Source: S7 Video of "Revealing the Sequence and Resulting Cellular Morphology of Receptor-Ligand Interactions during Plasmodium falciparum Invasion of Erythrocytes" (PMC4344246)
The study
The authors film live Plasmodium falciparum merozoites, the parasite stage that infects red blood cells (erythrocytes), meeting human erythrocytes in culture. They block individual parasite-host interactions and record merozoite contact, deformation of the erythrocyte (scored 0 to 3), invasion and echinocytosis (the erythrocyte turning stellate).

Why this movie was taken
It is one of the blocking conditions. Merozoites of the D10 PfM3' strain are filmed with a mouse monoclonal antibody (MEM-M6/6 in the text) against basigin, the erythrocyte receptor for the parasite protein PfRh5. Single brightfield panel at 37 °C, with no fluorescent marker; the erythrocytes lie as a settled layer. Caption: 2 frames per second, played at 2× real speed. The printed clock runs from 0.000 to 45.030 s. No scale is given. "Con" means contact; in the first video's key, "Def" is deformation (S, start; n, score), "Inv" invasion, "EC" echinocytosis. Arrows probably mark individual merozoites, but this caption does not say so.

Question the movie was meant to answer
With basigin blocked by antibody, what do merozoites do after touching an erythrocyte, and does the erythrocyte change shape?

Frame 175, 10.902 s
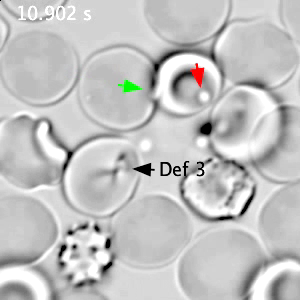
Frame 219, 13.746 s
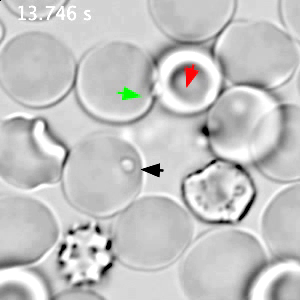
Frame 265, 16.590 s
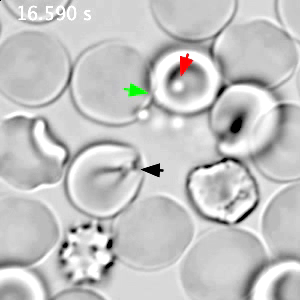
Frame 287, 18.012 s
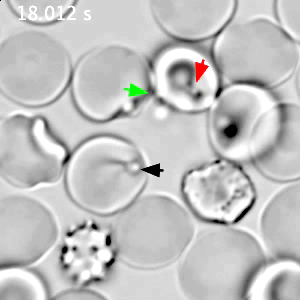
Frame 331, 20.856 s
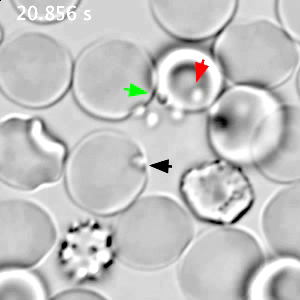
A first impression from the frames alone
An unscored host goes from strong strain to quiet with two bright spots that stay put: parasites arrested on the surface, or breakthrough entry?. Seen: this erythrocyte is strained or pitted for about the first 20 s. A spot near the medium-facing margin is visible from about 10.9 s and a deeper one from about 11.4 to 12.8 s. Both are present in most later frames and hold nearly the same places in the cell from about 29 s to the end, apart from the brief fold at 38.394 s. Over the same period the spot on the third merozoite's host wanders and crosses to another cell. Known: the normal order is deformation, then quiet and entry, and the background reports no complete block. Inference: strain followed by a fixed spot is the pattern expected of entry, so a breakthrough invasion should be excluded. Firm surface attachment without pulling is at least as likely, because no entry step, shrinking body or crenation is seen. If they are surface parasites, they form a firmly held class different from the wandering and pulling ones.

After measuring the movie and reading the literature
Two likely malaria parasites lingering on a cell
In one film with the red cell's basigin receptor blocked, two bright spots stay over one red cell for at least 15 seconds while it folds twice more, most simply read as malaria parasites held outside, though the film cannot prove they stayed out.

This film cannot show whether the two spots are inside or outside the cell: it has one focal plane, no stain, and ends at 45 s. What follows concerns one erythrocyte and two spots in the only anti-basigin movie.

The spots are real. From 29.4 s one was found at 34 of 34 time points and the other at 32 of 34. They are confined rather than fixed: each ranges over 6-9 pixels and their separation varies from 26 to 36, while neighbouring patches drift with an SD below 0.8 pixel.

The account around them needs correcting. Much of the early dark 'pit' is a compact black body that starts outside the cell, passes over it, leaves, returns and ends in the gap beside the cup-shaped cell. It resembles the pigment body left by burst schizonts in other movies, so early darkness is not a measure of strain. Nor is the cell simply quiet later. It folds twice, at about 27.5 and 38.4 s, when interior contrast roughly doubles while a plain neighbour stays low.

I tested whether those folds lie at the spots. They do not, beyond chance. A third faint spot also drifts over the cell from 39 s, so I cannot say which parasite, if any, pulled.

External attachment remains the simplest reading, about 78%. D10 parasites normally need 13 s before entry and 10 s to enter, yet this cell is still folding some 26 s after the deep spot appears. In untreated S2 a bright spot was followed by a grey ringed body inside a cell; neither spot here takes that look. The authors' Fig 2A shows a resting top contact as such a spot. Against this, the deep spot dims somewhat near the end. Missing crenation says little, since it averages 31 s after entry and varies widely. Loose bodies lying over the cell get 13% and entry 7%.

A firm-hold class is not supported: a similarly still spot occurs in untreated S2, and tracked spots in the anti-PfRh5 and heparin movies moved more or were lost.

The source paper reports no invasion in four anti-basigin ruptures, with normal deformation and no crenation, but not this cell. Attachment without entry is already in print: the same antibody left attachment frequency unchanged and slightly raised detachment force (PMC11449297), and blocking the partner complex left merozoites cycling through deformations (PMC9712106).

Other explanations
Breakthrough entry by one or both: about 7%. For: confined spots after deformation; deep spot dims late. Against: no ringed body, later folds; 0 invasions in 4 D10 anti-basigin ruptures, and 0/22, 0/19 and 1/16 for W2mef plus Fluo-4 at 20, 10 and 2.5 ug. Missing crenation is not evidence: it comes on average 31 s (SD 23.5) after D10 entry. 
Merozoites or debris lying above or below without specific binding: about 13%. For: bright look of out-of-focus bodies, an equally still spot in untreated S2, folds not centred on the spots. Against: confined at least 15 s while other bodies drift. 
Membrane bumps or optical features: about 2%. Against: absent at 0 s, they move independently. 
Separate point: early darkness is mostly the pigment body, about 85%; its identity is inferred from look and motion.

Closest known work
Nearest: PMC11449297 (passages opened): same antibody MEM-M6/6, 10 ug/ml; attachment frequency unchanged, detachment force 31 +/- 3 against 24 +/- 2 pN (p = 0.037). Same: attachment persists when entry is blocked. Differs: optical tweezers, NF54, no positions over time. 
PMC9712106 (passages opened): PCRCR inhibited, strong deformation persists and merozoites cycle through deformations. Differs: parasite-side block, 3D imaging. 
PMC4344246 (source, opened): same movie. 
PMC10529537 (passages opened): antibodies change deformation duration; RON2L-treated merozoites stay attached. 
Left as new: only the positions of two spots on one cell, which is too little for a new class.

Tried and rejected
First backward track had wrong seeds and followed the cell edge; redone. Rigid fixation rejected: separation varies by 10 px. Interior darkness as early strain rejected: the black body dominates it. Claim that folds arise specifically at the spots rejected: no nearer than chance. S2 polarity test unusable because the box included the cell rim. Several S5 and S9 control tracks failed or fell to noise peaks.

